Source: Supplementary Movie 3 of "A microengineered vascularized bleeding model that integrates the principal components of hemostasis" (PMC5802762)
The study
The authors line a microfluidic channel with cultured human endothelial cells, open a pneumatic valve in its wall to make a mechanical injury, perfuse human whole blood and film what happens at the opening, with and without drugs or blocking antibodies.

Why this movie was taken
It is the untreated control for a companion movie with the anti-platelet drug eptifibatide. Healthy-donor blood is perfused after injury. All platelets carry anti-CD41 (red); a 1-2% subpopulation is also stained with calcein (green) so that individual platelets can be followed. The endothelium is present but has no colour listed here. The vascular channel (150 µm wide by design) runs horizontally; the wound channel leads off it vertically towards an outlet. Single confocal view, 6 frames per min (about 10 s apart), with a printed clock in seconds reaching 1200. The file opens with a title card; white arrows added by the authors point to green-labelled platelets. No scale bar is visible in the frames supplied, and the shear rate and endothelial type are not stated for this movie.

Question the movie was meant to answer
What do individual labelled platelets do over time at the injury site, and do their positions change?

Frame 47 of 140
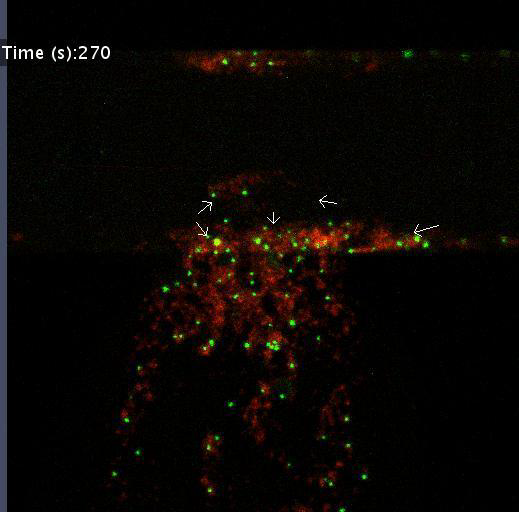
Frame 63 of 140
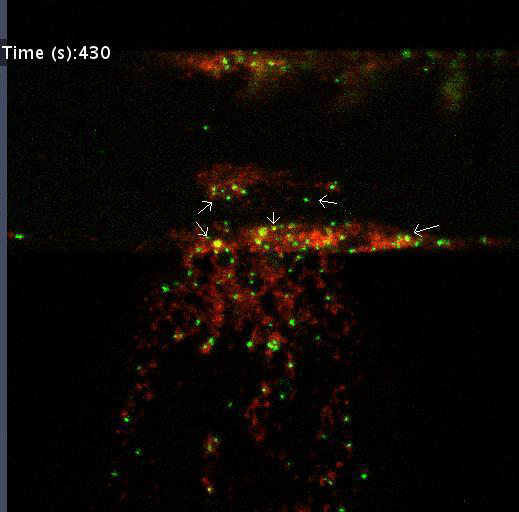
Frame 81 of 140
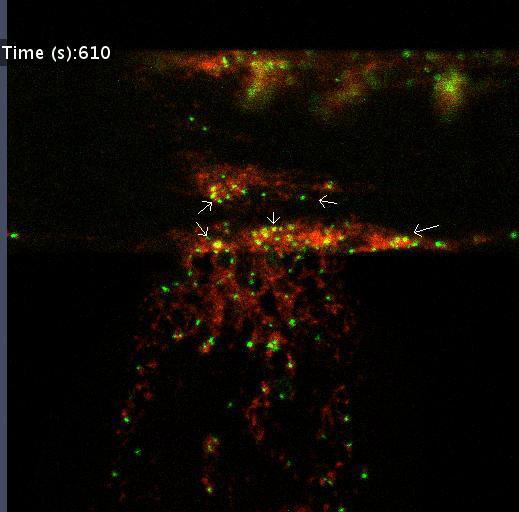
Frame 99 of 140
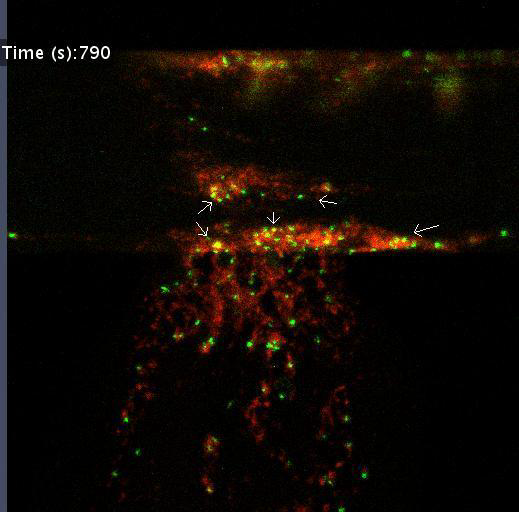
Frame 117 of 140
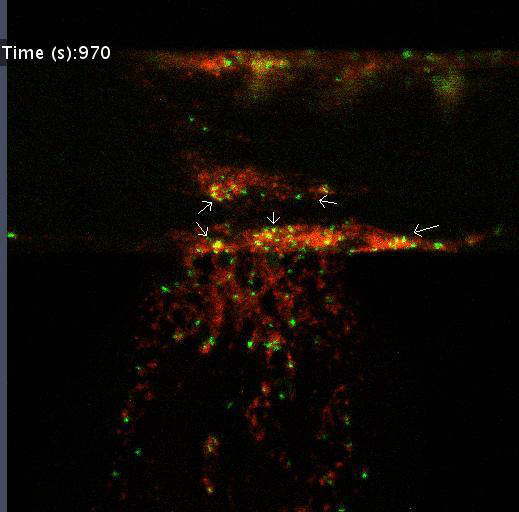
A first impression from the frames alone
Platelets at the thin wall margin creep upstream toward the wound, farther the farther out they start. Frames: tracers on the wall margin move toward the wound, outer ones by more than inner ones, while wound-channel tracers hold still; the motion slows and nearly stops after about 970 s. Inference: a displacement that grows with distance from a fixed core is what a shortening sheet attached to that core would give, so contraction seems to be distributed along the margin and not confined to the plug edge. The moving unit could instead be endothelium carrying platelets; that would mean platelets drag the vessel lining toward the breach, which might help cover it.

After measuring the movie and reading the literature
Clot tail creeps upstream, outermost platelets most
In one movie, most labelled platelets in the thin clot tail just downstream of a wound were drawn back upstream, the outermost by most, as a contracting clot would do; the cause was not tested, and objects far upstream of the wound also moved upstream, away from it.

No test of cause is possible here: Movie 3 has no myosin inhibitor, endothelial label or flow reading. What is seen is movement.

When the plug forms, platelets also settle as a thin tail on the vessel wall downstream. Between 320 and 500 s, 8 of 11 labelled platelets there moved upstream beyond the noise and none downstream; over 300-1000 s, 5 of 8 upstream and 1 of 8 downstream. Forty-six wound-channel platelets stayed still. Outer platelets went farther: 5 px near the lip, 7-10 px beyond, 30 px at the far end. Without the farthest tracer the trend survives early (Spearman -0.75, n=10) and is not significant over longer or later windows. Movement fades smoothly and is almost over by 970 s.

Contraction of the platelet mass is the likeliest cause. A still core with faster edges is what contracting clots show (PMC5668372), and a chain model predicts fast borders with exponential slowing (PMC7998474). The Movie 2 control also creeps upstream on its downstream margin, and its eptifibatide half does not. But strain is not uniform: the outer strand shortened about 30% and one inner stretch not at all.

Several results go against a simple reading. The farthest downstream margin platelet in eptifibatide Movie 4 moved 3.8 px upstream relative to the wound channel, about as much as one Movie 3 platelet at x=440. On Movie 3's upstream margin, the one green tracer moved 15 px away from the wound, and two of four red peaks moved 5-6 px the same way. I had proposed that every aggregate shortens to its upstream end; the Movie 2 upstream margin and the Movie 3 top wall do not bear that out. A wall film sliding upstream, or recoil as flow falls, could contribute.

Dragging of endothelium to the breach is not supported. Two platelets lowest on the edge did not follow those above, the tail's end lifts off, and stained endothelium in Movies 1 and 5 did not converge on the wound. Those are other runs, so it is unlikely and not excluded.

The paper reports the core fact: platelets displaced against flow, attenuated by eptifibatide, with an arrow on this group. Figs 1 and 2 and the supplement passages show no tracks or strain. Wall-adherent contraction has been measured after flow stop (PMC9192180). What is left is a modest new case of a known gradient, under flow, in one movie with 8-11 tail platelets.

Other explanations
1. Endothelium carrying platelets, dragged to the breach (~5%). For: lining unlabelled. Against: lowest edge tracers (2 of 2 cited) do not follow; the tail lifts off; upstream-margin objects go the wrong way; labelled endothelium in Movie 1 shifts 2 px or less, Movie 5 lower-margin cells 1-4 px without convergence. These are other runs, Movie 1 with a small plug. Movie 5 has larger local shifts (up to 12 px in one mid-channel window), so endothelium is not always still.
2. Injured endothelium or a wall film sliding upstream on both sides (~10%). For: both margins of Movie 3 move upstream, more the farther from the wound. Against: still lowest tracers; the tail lifts.
3. Passive recoil as flow drag falls (~10% as the main cause). For: upstream motion on both sides; exponential slowing. Against: tracers move at once on landing at different times while flow streaks are still present to ~460 s. Flow not measured, so not excluded.
4. Drift or focus (<2%): 46 still tracers. Focus affects only the last tail tracers.
5. Individual crawling (~2%): neighbours move coherently.

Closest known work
Nearest: PMC5668372 (opened by passage): tracked platelets in contracting clots; stationary centre, rate rising to the edge (0.020 vs 0.009 µm/s); platelet speed reduced by myosin inhibition and abciximab. Same gradient; differs in static fibrin clots, no flow, wound or endothelium.
PMC7998474 (opened): chain model, border platelets fastest, exponential slowing, border pairs closest. Model and static assay.
PMC10449797 (opened): model with outward rise in radial velocity.
PMC9192180 (opened): global and local contraction of wall-adherent clots after flow stop; no platelet tracks or endothelium.
PMC10877441 (opened): low blebbistatin abolished thrombus contraction, not build-up, citing earlier work.
PMC6416331 (abstract only): contractile force of aggregates under flow.
Left as new: the gradient measured platelet by platelet under flow beside an endothelial wound, in one movie.

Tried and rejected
- Drift: rejected.
- Uniform strain: r=-0.93 leans on one far tracer; pair changes run from +4 to -31%.
- 'Each aggregate shortens to its upstream end': dropped as a general rule after the Movie 2 regions and Movie 3 top wall disagreed.
- 'No creep with eptifibatide': narrowed; 1 Movie 4 margin tracer moved -3.8 px.
- Abrupt stop at 970 s: smooth decay instead.
- Endothelial pull in Movies 1 and 5: none towards the wound.
- Movie 2 matching recovered a synthetic -1 px shift as -0.998.
- Tracers (305,200) and (332,186) above the margin creep 9-10 px, more slowly; unexplained.
- Red shift matching on the lowest rows (246-254) gave mixed signs, one window correlating at only 0.14, so it does not settle depth.

